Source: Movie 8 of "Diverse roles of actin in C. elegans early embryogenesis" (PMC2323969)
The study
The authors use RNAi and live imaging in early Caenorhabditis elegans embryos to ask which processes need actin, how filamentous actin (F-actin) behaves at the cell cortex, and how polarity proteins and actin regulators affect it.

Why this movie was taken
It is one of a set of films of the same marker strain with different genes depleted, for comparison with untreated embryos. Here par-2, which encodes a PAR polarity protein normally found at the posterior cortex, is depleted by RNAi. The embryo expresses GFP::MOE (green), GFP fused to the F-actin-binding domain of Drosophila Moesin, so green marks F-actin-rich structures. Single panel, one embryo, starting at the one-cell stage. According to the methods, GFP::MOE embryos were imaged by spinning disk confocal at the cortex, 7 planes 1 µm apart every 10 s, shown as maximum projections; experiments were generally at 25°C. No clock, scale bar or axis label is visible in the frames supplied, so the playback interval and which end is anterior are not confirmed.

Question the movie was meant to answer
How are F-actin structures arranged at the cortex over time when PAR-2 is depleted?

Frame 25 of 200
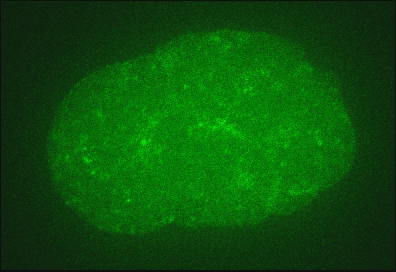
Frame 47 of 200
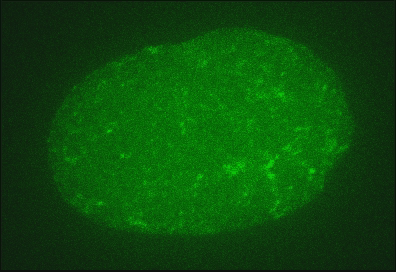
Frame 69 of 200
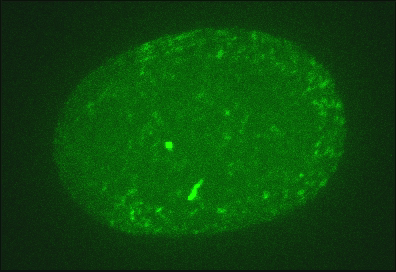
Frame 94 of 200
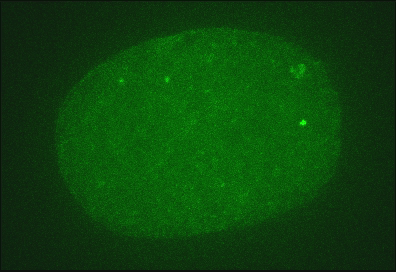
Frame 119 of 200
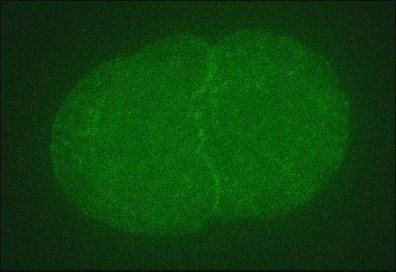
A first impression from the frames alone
The probable posterior tip loses its puncta late, after puncta had invaded the posterior half without PAR-2. Seen: puncta cover both halves at frames 52-57 and are densest in a band a short way in from the tip. By frame 63 the tip is nearly bare while the band and centre still carry puncta, and at frames 69-74 the tip is bare while the opposite end stays rich. The centre was still populated at frame 63, so a whole-field focus change does not easily explain this first step. Known: PAR-2 normally keeps the posterior cortex clear during maintenance, and other posterior factors such as LGL-1 and PAR-1 can act partly in parallel with it. Inference: a second, PAR-2-independent clearing may act over a small zone and pile actin at its border, or the posterior spindle aster or centrosome may locally inhibit the cortex. Residual PAR-2 is another explanation.

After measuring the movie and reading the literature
Without PAR-2, returning actin gathers beside bare tip
In the one filmed worm embryo depleted of the polarity protein PAR-2, actin dots that had come back to the rear end streamed towards it, gathered in a band about a quarter of the way along, and left the very rear tip nearly bare for a few minutes.

The main limits come first: this rests on 1 of 1 par-2(RNAi) embryo, and no second embryo, single z-plane or PAR-2, centrosome or myosin marker was available. Cause is therefore untested.

In a normal C. elegans zygote, actin-rich puncta occupy the anterior half after pronuclear meeting, and a small cap of puncta stays at the extreme posterior. The paper says so, and its control movie shows 11-18% puncta cover at the tip about 42-34 frames before furrowing. With PAR-2 depleted, the paper reports puncta becoming uniform over the cortex.

This movie goes further. The left end is posterior, because mirrored frames match the paper's own panels. Puncta reach 10.8% cover near the tip at frames 52-55, then fall to 1.7% at 60-63 and 0.4% at 64-67, while the zone at 20-35% of length climbs to about 15% and the middle stays populated. Outline, edge sharpness and mid-cortex intensity hold steady, and a comet is later imaged inside the bare cap. The observation is real. Its onset depends on the measure: frame 56 for cover at the very tip, about frame 62 for object count in the wider cap.

The first reader read the band as actin piled up by a clearing zone. Motion suggests otherwise for most of it. Over frames 44-58, puncta at 22-44% of length move towards the posterior at 3-6 pixels per frame, well above a comparison of distant frames, while the tip hardly moves. The band appears where this stream stops. I favour convergent flow, but the movement measured inside the cap is too small to explain its whole loss, so local disassembly probably contributes. A centrosomal cue is a serious rival, though the documented late ECT-2 displacement comes at anaphase. LGL-1 or PAR-1 clearing is unlikely, since neither is recruited to the posterior without PAR-2. The par-1(RNAi) tip also becomes sparse, so a sparse tip is not by itself peculiar to par-2 loss. Residual PAR-2 cannot be excluded.

Posterior-directed flow in par-2 mutants is established (PMC3785961). What remains as new is the uneven end result: a subpolar band and a transient bare pole. Fig. 3 shows the covered cortex and then skips to ring formation. The primary papers on par-2 myosin flow were not reached, so absence from print is weak evidence. This is a modest extension of known behaviour; the other four par-2(RNAi) embryos of the series would show whether it repeats.

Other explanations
1. Local inhibition by the posterior centrosome/AIR-1 acting on ECT-2. For: small zone at one pole, moving edge, known centrosome-directed ECT-2 displacement. Against: documented late displacement is at anaphase, whereas this begins 35-40 frames before furrowing at frames 96-97 (~6 min if 10 s per frame); ECT-2 asymmetry at cytokinesis is reduced in par-2(RNAi). No centrosome marker. 25%.
2. Residual PAR-2 re-forming a small domain. For: RNAi, no PAR-2 marker. Against: puncta had covered the posterior; first division looks near equal, not measured. 20%, cannot be excluded.
3. LGL-1/PAR-1 clearing. Against: the review says neither is recruited to the posterior cortex in par-2 mutants; the control tip keeps puncta; the par-1(RNAi) tip still becomes sparse. 5%.
4. Tilt or focus. Against: centre populated, outline and edge slope unchanged, comet imaged at the tip at frames 76-80. 5% for frames 55-65; plausible for the later central emptying. Single planes are not available.

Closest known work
PMC3785961 (opened, review), the nearest: in par-2 mutants aPARs re-enter the posterior in maintenance phase with posterior-directed flows that re-equilibrate myosin. Same: return and flow direction. Left as new: the subpolar band and transiently bare pole, not mentioned in the passages read. It cites Munro et al. 2004, which I could not reach.
PMC9799973 (opened): centrosomal AIR-1 displaces ECT-2 from the posterior at polarization and anaphase; asymmetry reduced in par-2(RNAi). Similar local inhibition, different time and readout.
PMC6417861 (opened): NMY-2 clearance and flow kymographs in par-2(RNAi), apparently for polarity establishment; figures not seen, so a later band there cannot be ruled out.
PMC2323969: source paper, opened.
PMC3080402, PMC4319824: search hits only, not opened.

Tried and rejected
Tests needed but not possible here: a second par-2(RNAi) or par-2 null embryo, single z-planes, and PAR-2, centrosome or myosin markers. Reversed axis: rejected by matching mirrored frames to Fig. 3. Bleaching or focus as cause at frames 55-65: rejected. Small-window flow analysis at noise level, replaced by ensemble correlation with a far-apart-frames null; on the control it gave +2 px/frame anterior flow around frames 12-22, as expected. Reading the spots at frames 76-80 as tip recovery: mostly a comet. cdc-42 and par-6 tip numbers discarded because adjacent embryos entered the mask.

